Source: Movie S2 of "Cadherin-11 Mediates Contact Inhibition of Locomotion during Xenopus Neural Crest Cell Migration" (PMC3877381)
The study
The authors disturb the cell-cell adhesion molecule Xenopus cadherin-11 (Xcad-11), or Wnt/PCP signalling, in cranial neural crest (CNC) cells. They follow the cells in embryos, in explants and as colliding single cells.

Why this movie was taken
Stained fixed embryos give only snapshots, so labelled CNC was transplanted into Xenopus laevis embryos and filmed live from stage 19 to stage 26. Here the graft carries an antisense morpholino against Xcad-11 (knockdown); a companion movie shows a wildtype graft. Green is GAP43-GFP, marking cell membranes; red is H2B-mCherry, marking nuclei. Only the graft is labelled. Single panel, lateral view, anterior to the left and dorsal to the top. Spinning disc confocal, 10x air objective, one image every 10 min; the printed clock runs from 00:00 to 13:20 (h:min). Scale bar 100 µm.

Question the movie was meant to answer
How do grafted CNC cells with reduced Xcad-11 behave over this period, where do they go, and how are they arranged relative to one another?

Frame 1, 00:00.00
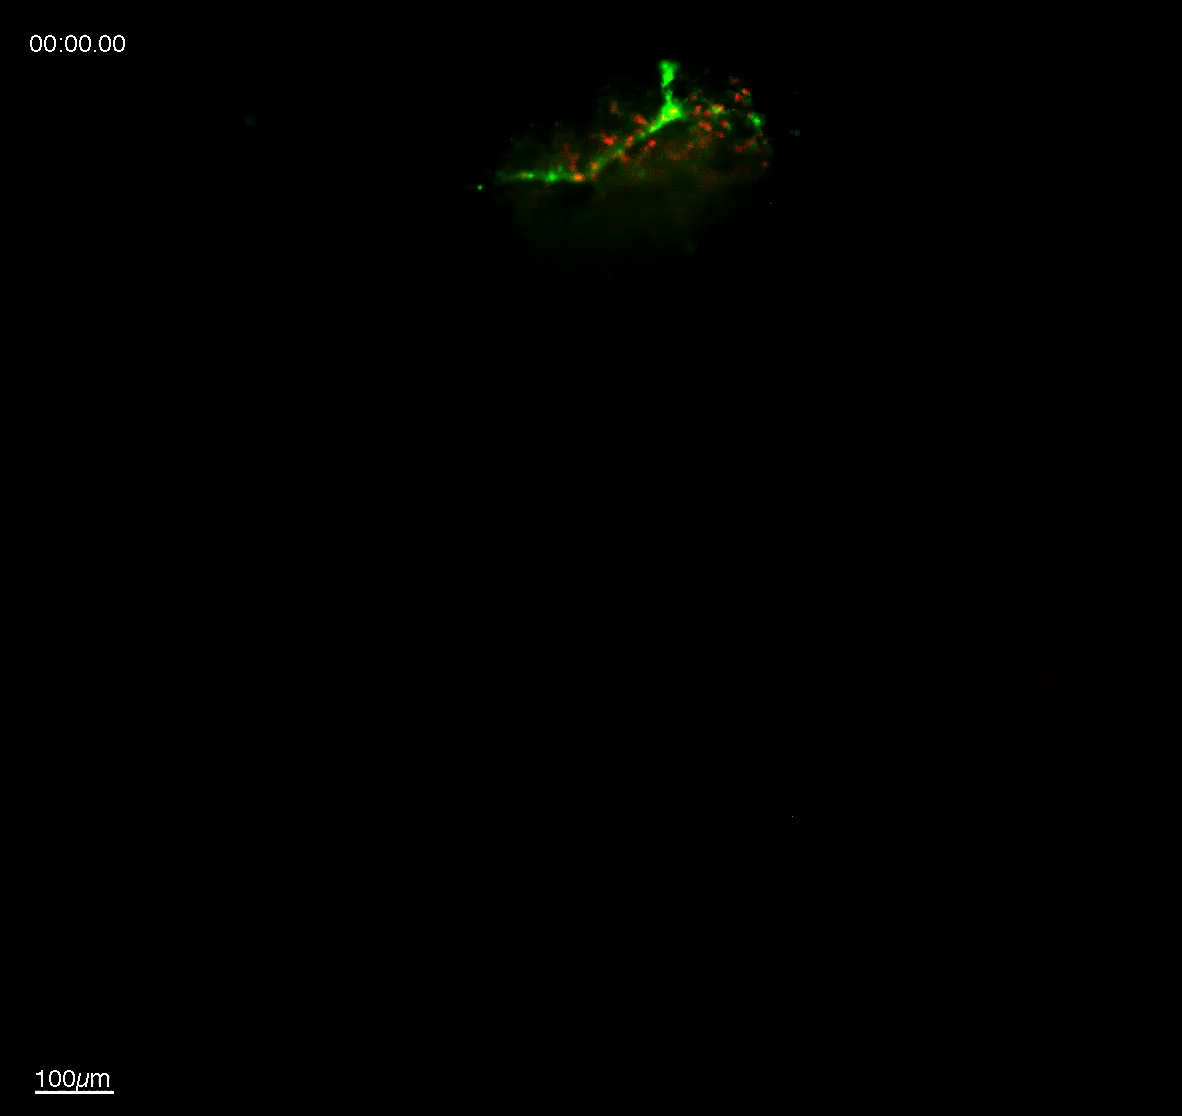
Cranial neural crest cells arise at the border of the neural plate. Around stage 19 they normally leave beside the closing neural tube and move ventrally beneath the epidermis, as streams into the face and pharyngeal arches. From other work, they travel as a loose collective: cadherin contacts hold neighbours together briefly, and contact inhibition of locomotion makes colliding cells retract and repolarise, which directs protrusions into free space. Xcad-11 is a crest cadherin linked to both protrusive activity and cell contact. This experiment lowers it only in the graft, within an unlabelled and presumably normal host, so it asks what the crest cells themselves need it for: to leave, to stay together, or to keep to their routes.

At the start the graft is still a single compact patch at its dorsal implantation site, about 350 µm along the head axis. H2B-mCherry nuclei crowd its dorsal part, and no labelled cells lie in the ventral territory, so migration has not visibly begun. GAP43-GFP is concentrated in a branched line across the patch, probably a fold or the healing graft-host seam, where membranes are packed. The dim ventral haze is probably graft tissue below the focal plane, so it cannot be read as emigrating cells.

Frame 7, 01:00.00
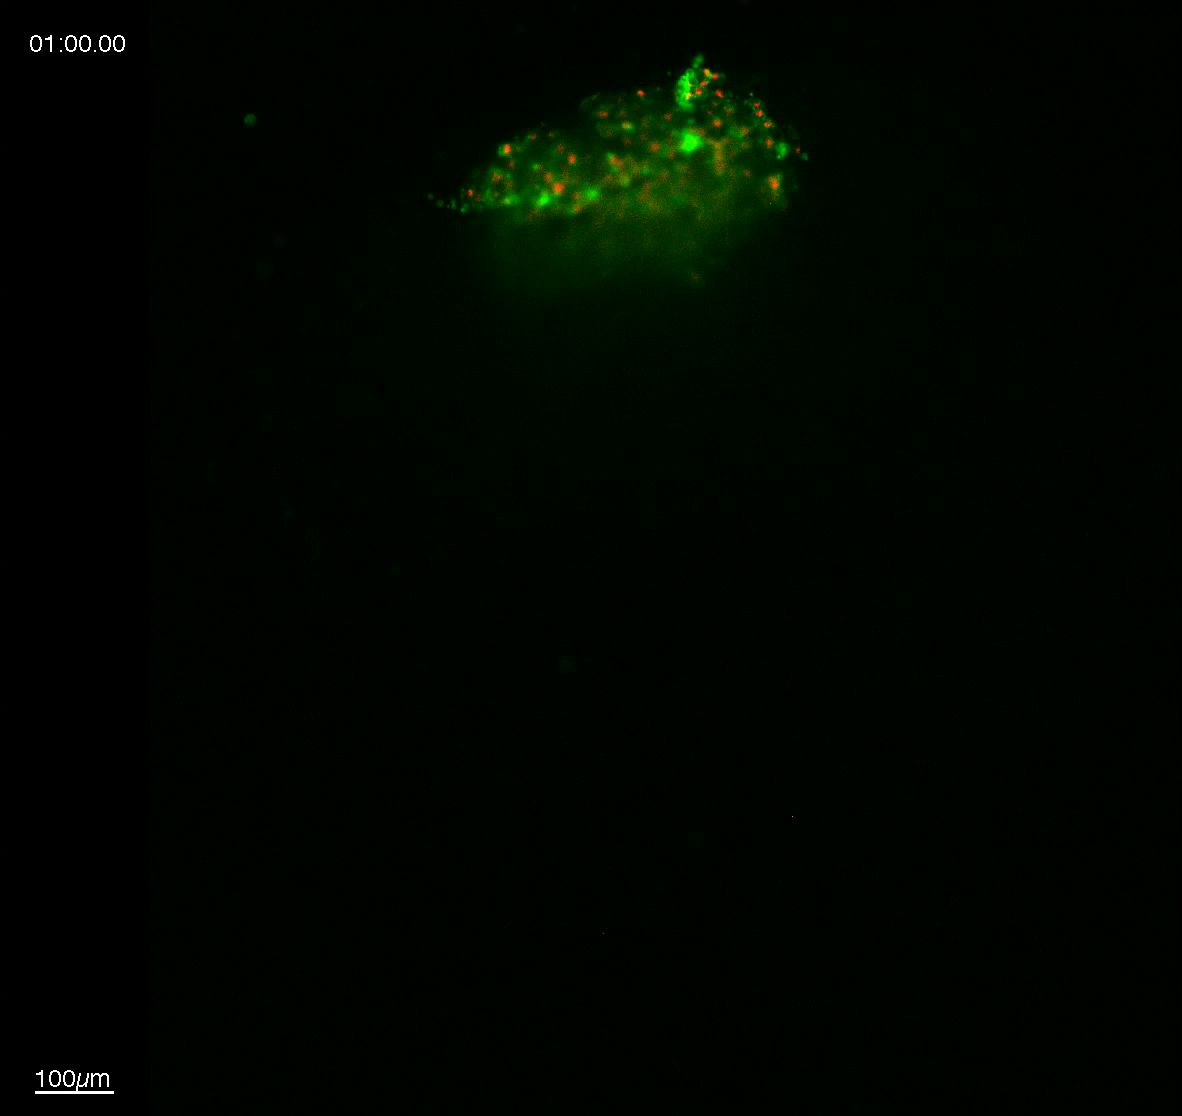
The graft is settling into the host and flattening, and its ventral half spreads ventrally, but its cells have not formed streams. Between about 20 and 40 minutes the continuous GAP43-GFP line breaks into separate foci, and H2B-mCherry nuclei become visible more evenly across the patch. This fits the earlier reading of a temporary fold or healing seam: tightly packed membranes probably relax as the tissue flattens, although a shift in focus could add to the effect.

Landmarks in the middle of the patch and a faint focus at its posterior-ventral margin move about 35–40 µm ventrally in the hour, roughly 0.6 µm per minute, while the dorsal tip stays at its level. The tissue between them lengthens by about 15% along both axes, so the patch spreads as a whole instead of releasing cells. Its length grows from about 350 to over 400 µm, and its anterior end sinks slightly.

Small GAP43-GFP dots without clear nuclei trail from that end, so they are more likely membrane fragments or thin protrusions than emigrating cells. The ventral haze brightens along with the background, so it is weak evidence of advance by itself. An hour without streams does not yet show a knockdown defect, because a fresh graft may need this time to heal.

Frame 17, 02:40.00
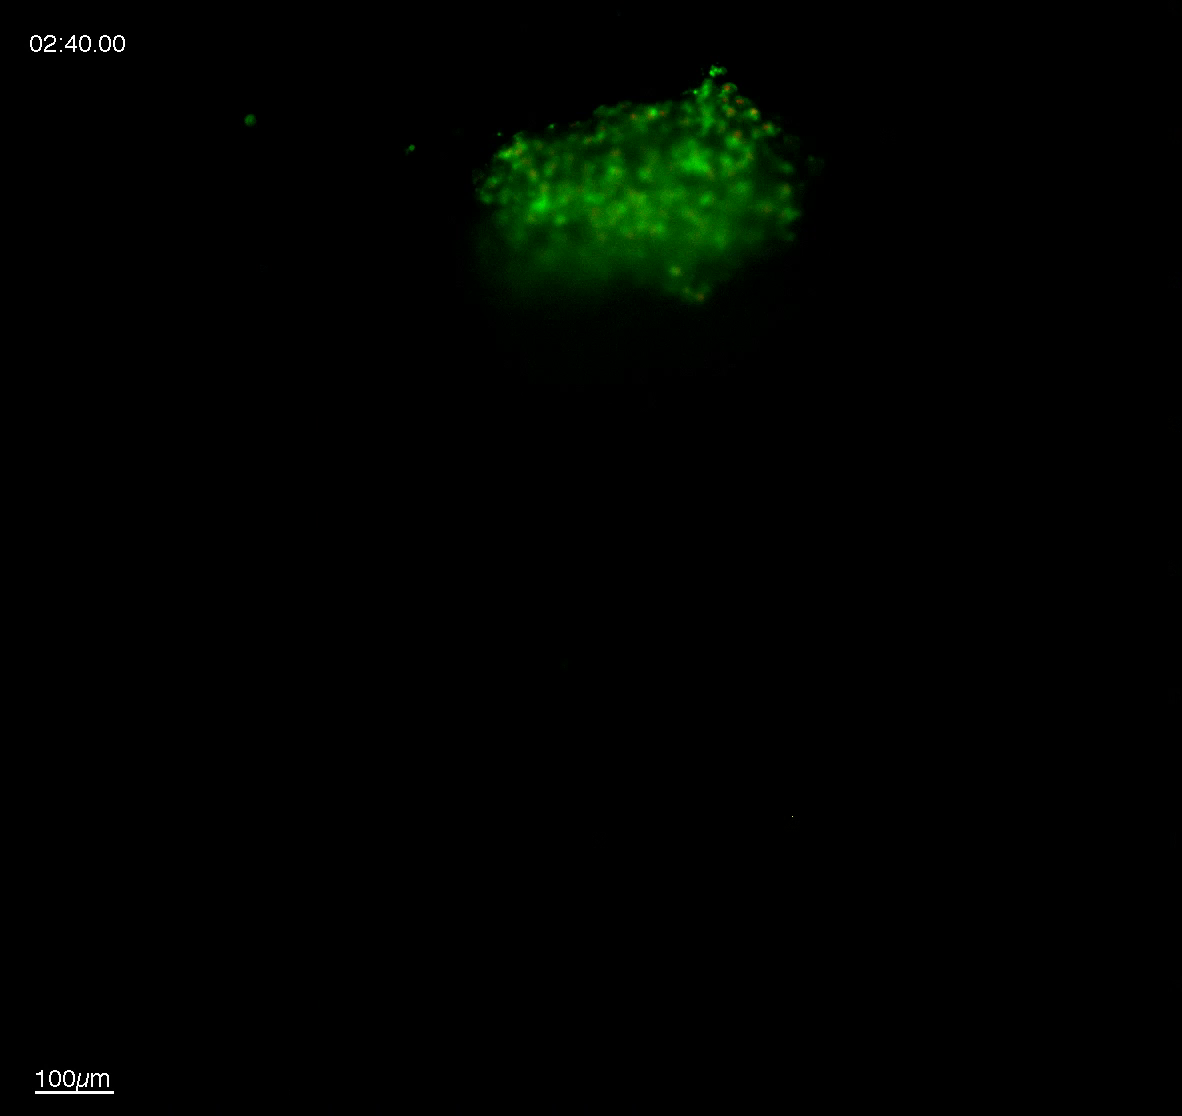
The knockdown graft is healing in as a cohesive sheet, and 100 minutes later its cells still have not formed ventral streams. Its anterior end pulls in from a tapered tip to a blunt edge. The nucleus-free GAP43-GFP dots there mostly disappear, and one is left isolated ahead of the graft, which supports reading them as fragments or shed debris. The earlier elongation was therefore probably settling rather than the onset of migration.

Membrane signal now fills the patch more evenly, with cell-scale texture reaching further ventrally, so at least part of the ventral haze was graft tissue coming into focus. The patch as a whole creeps only about 13 µm ventrally, far less than in the first hour, so the initial spreading is dying away. At the posterior-ventral margin, the faint focus sharpens into a small group with H2B-mCherry signal, about 20 µm further ventral. It stays attached, so flattening or focus could explain this local advance. Fainter nuclei probably reflect depth or bleaching, not cell loss. The companion wildtype graft by this time has sent out a ventral stream about 250 µm long and begun another, so a migration delay is likely, although one embryo of each kind cannot establish it.

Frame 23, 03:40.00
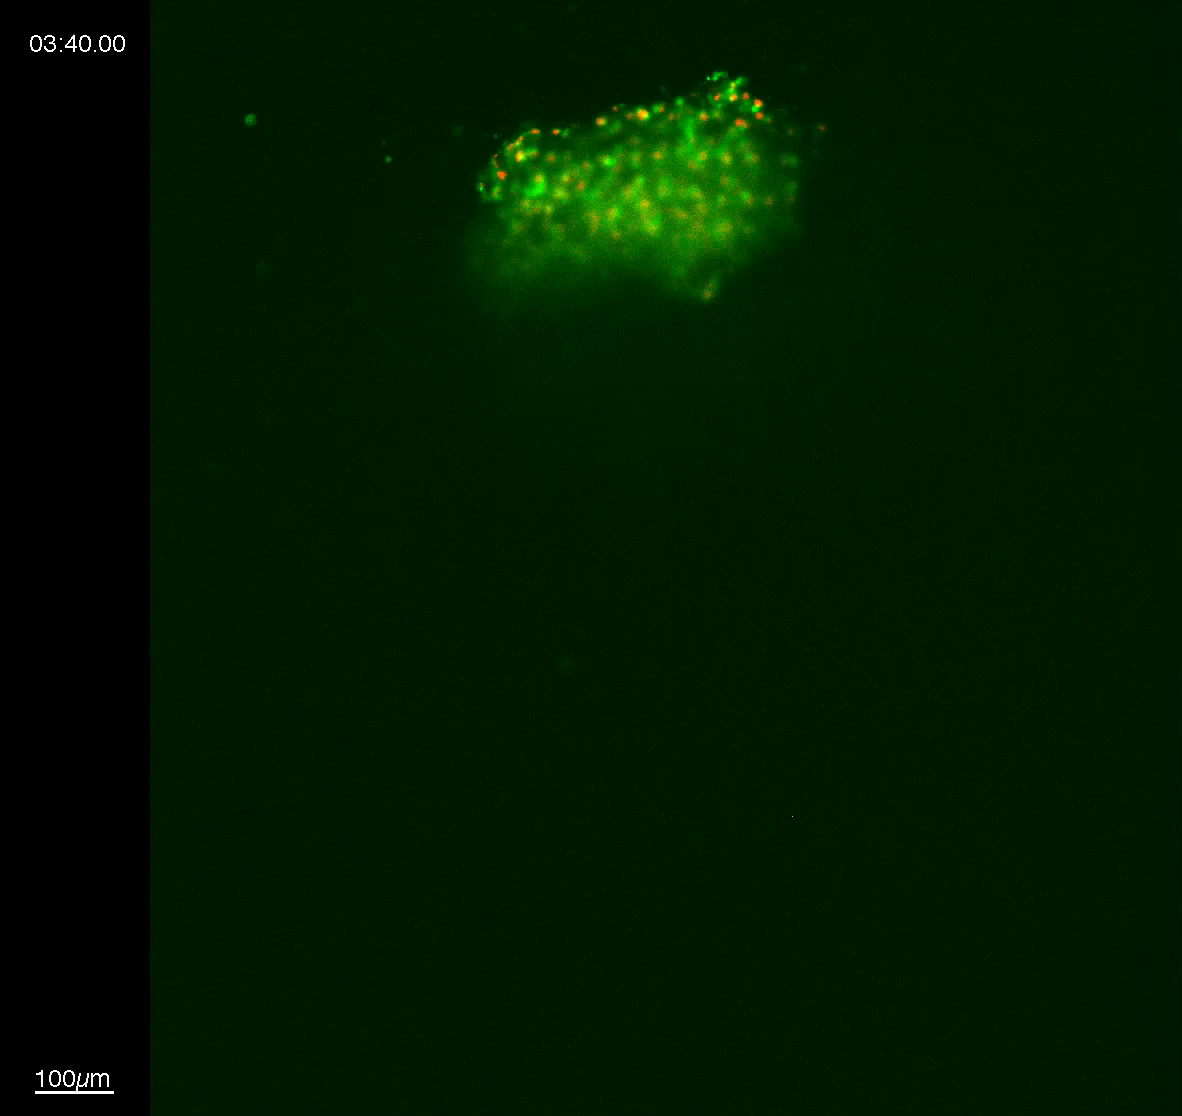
The knockdown graft holds its ground for another hour, still a cohesive patch with no stream entering the ventral territory. The small posterior-ventral group stays attached and shifts only about 10 µm, toward the posterior rather than ventrally, and the body of the patch drifts slightly dorsally. The ventral advance noted earlier has therefore not continued, and it was more likely local settling or a few edge cells protruding without persistent migration.

H2B-mCherry nuclei are again distinct across the patch and along its dorsal edge. Their signal rises and falls between time points, so the earlier dimming reflected focus or display changes, not bleaching.

The isolated GAP43-GFP dot ahead of the graft drifts steadily about 30 µm further anteriorly while another dot stays put. With no visible nucleus, it is probably a fragment carried along by host tissue, though a small cell cannot be excluded.

The graft's cells may be failing to break contact or to polarise into free space, but this view cannot separate those possibilities, or either from a slow start after grafting.

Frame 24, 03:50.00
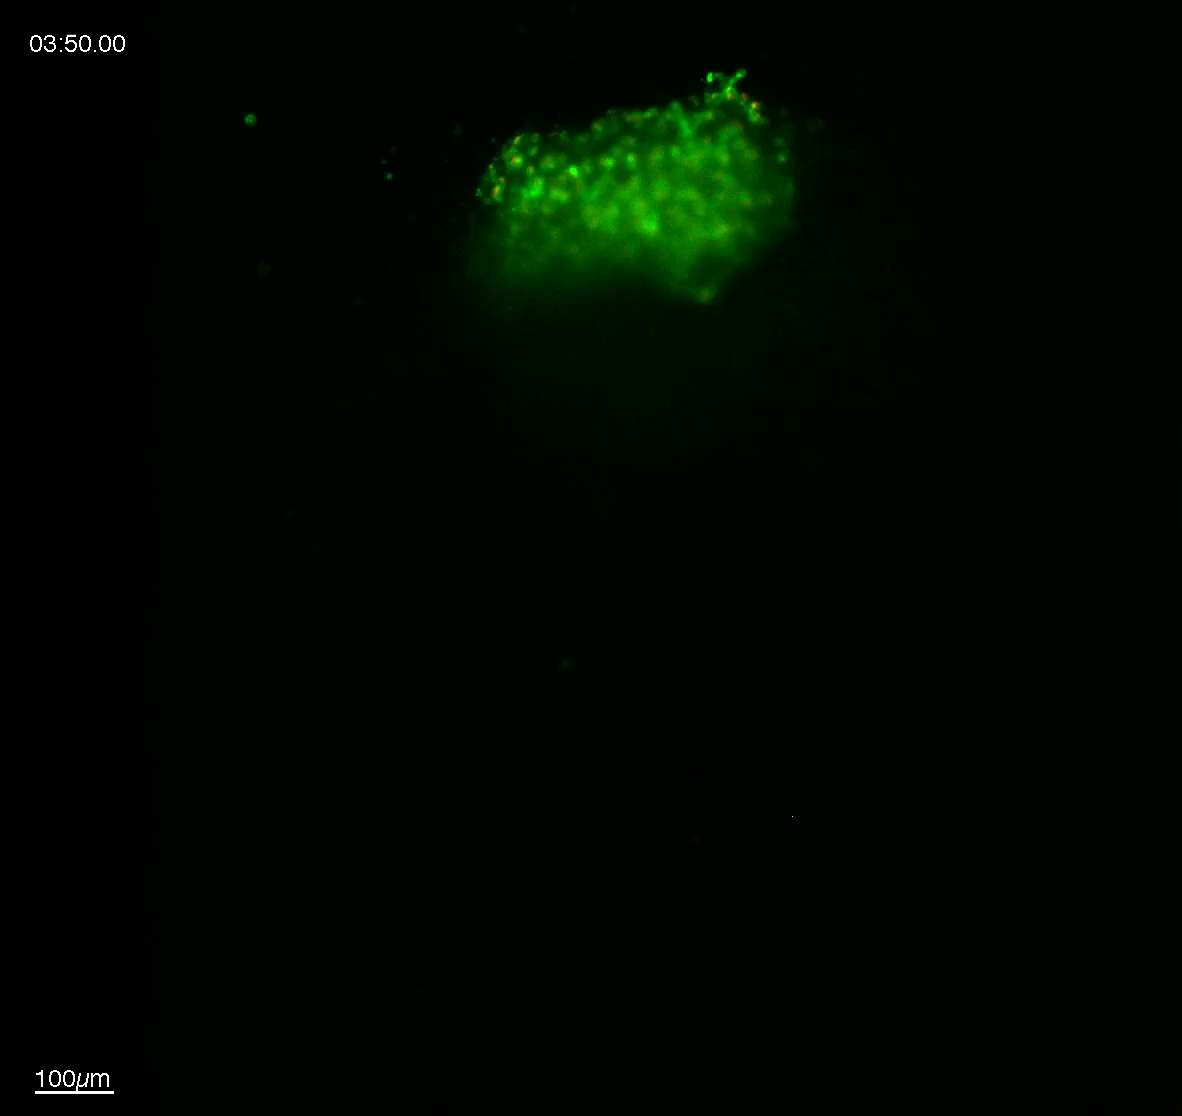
The knockdown graft stays in place as one cohesive patch. Its ventral border and the small posterior-ventral group keep their positions to within a few micrometres, and no cells detach into the ventral territory. Ten minutes is short for a migration that normally takes hours, so this extends the delay without adding new evidence about its cause. H2B-mCherry and the background dim together across the field, so the apparent loss of nuclei is a display or exposure change, not cell death. The faint glow below the patch likewise cannot be read as emigrating cells.

At the posterior-dorsal corner, membrane-rich tips remain attached to the patch, so edge cells may be protruding there, but without visible net movement.

Ahead of the graft, a tiny GAP43-GFP speck and a fainter neighbour shift together about 20 µm ventrally, while the more anterior dot stays still. Lacking clear nuclei and moving while the graft edge barely does, they are probably loose fragments, not pioneer crest cells.

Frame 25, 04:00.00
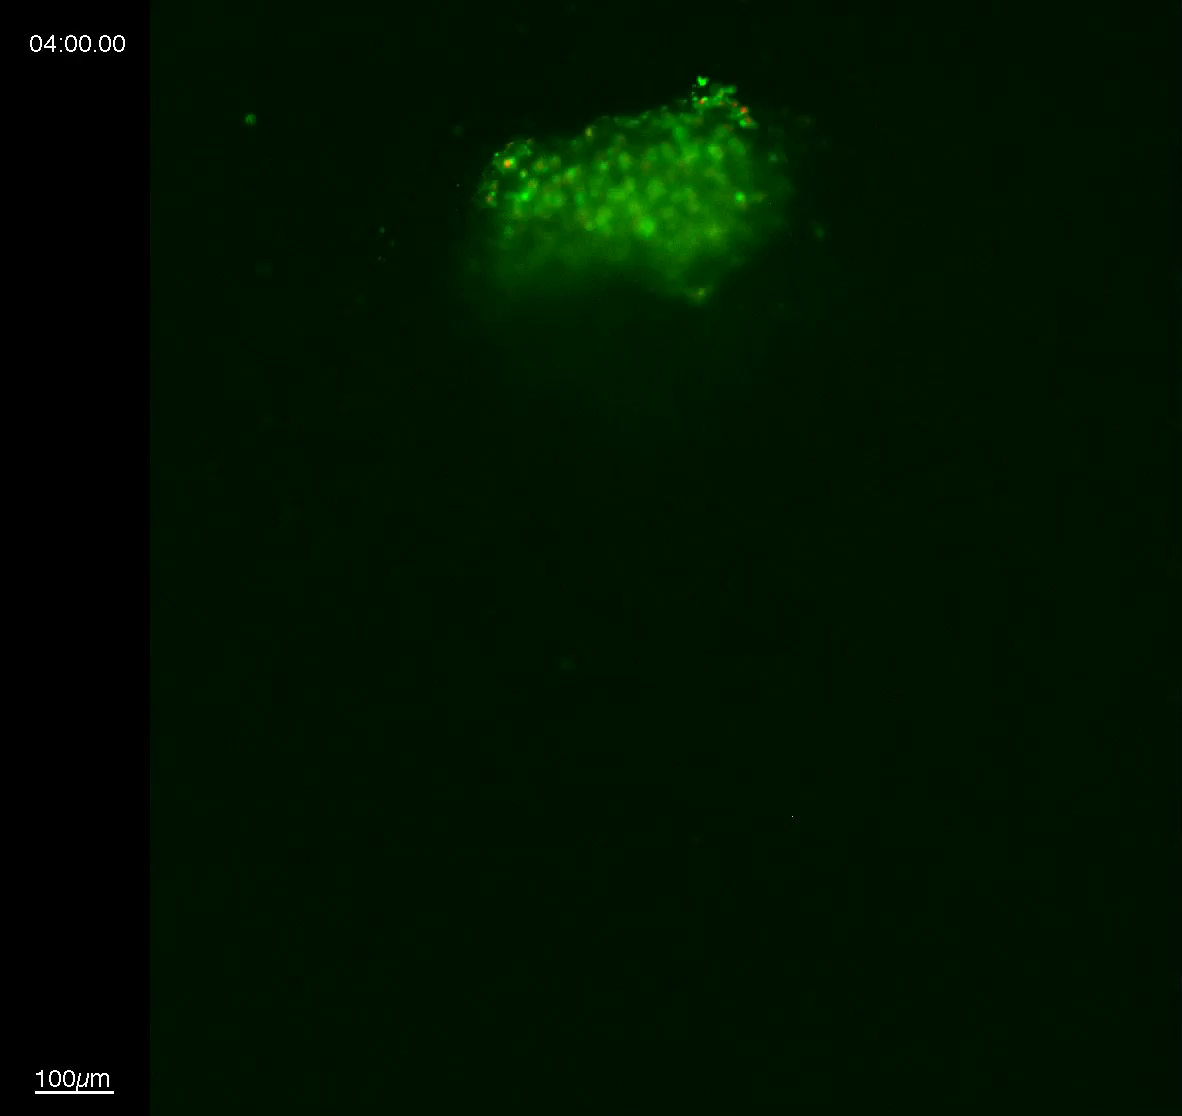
The knockdown graft remains a cohesive patch. Its ventral border has not advanced, and the posterior-ventral group is still attached, displaced by only about 5 µm. Cells inside the patch look more distinct and their H2B-mCherry nuclei are visible again, but this fits a focus and display change rather than cells separating. The membrane-rich cluster at the posterior-dorsal corner changes shape without moving off, so edge cells may be active there, or loose material may be rearranging.

Ahead of the graft, the tiny specks now lie roughly 70–100 µm further ventrally. If they are the same ones, that is about 7–10 µm per minute, too fast for typical crest crawling, which strengthens the fragment reading. They are probably debris on the embryo surface, perhaps swept by newly active epidermal cilia. A faint GAP43-GFP dot also appears just behind the graft, but without a clear nucleus or visible path from the edge it cannot be called an emigrating cell.

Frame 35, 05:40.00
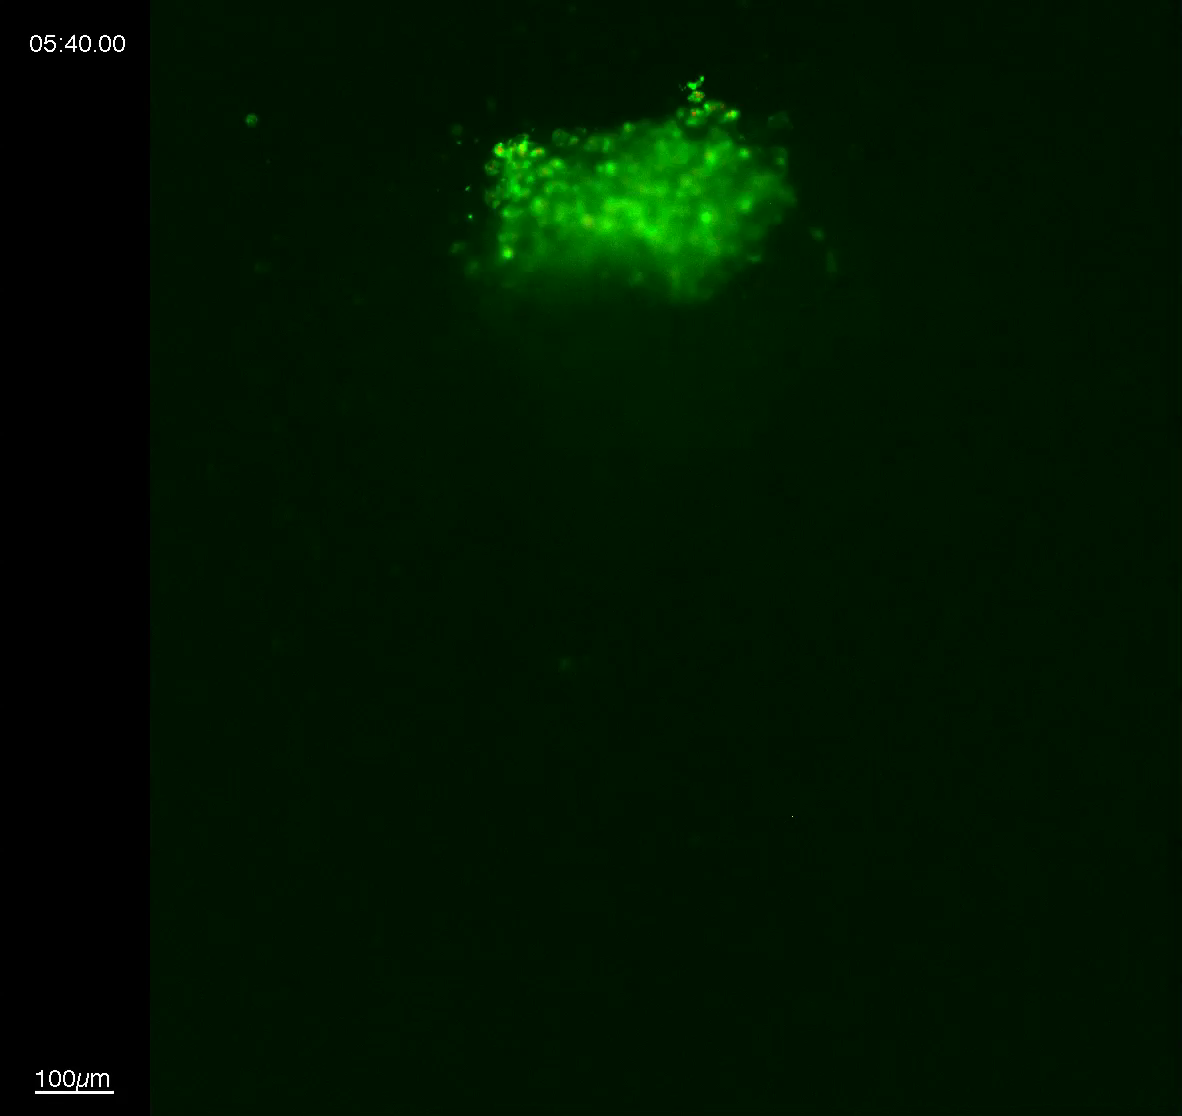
The graft's margin is loosening into individual cells, but still no directed migration follows. Around the anterior and dorsal edges, GAP43-GFP now outlines separate, rounded cells. A few lie beside the anterior-ventral corner, about 30–50 µm beyond the bright edge, where there was haze before; better focus could account for some of this. The posterior edge bulges only slightly, about 10–15 µm. The ventral border and posterior-ventral group have not advanced in 100 minutes, so the core remains cohesive. Rounded outlines suggest that these edge cells are detaching or blebbing rather than polarising; some may be damaged.

The faint dot behind the graft persists in place and is joined by a second, elongated one about 40 µm ventral to it. They could be a few escaped cells, but clear nuclei are missing and neither is travelling. The small specks ahead of the graft are gone within 20 minutes, as expected for loose debris. Edge cells therefore seem able to separate, which makes a purely adhesive block less likely there, but they have not become a ventral stream.

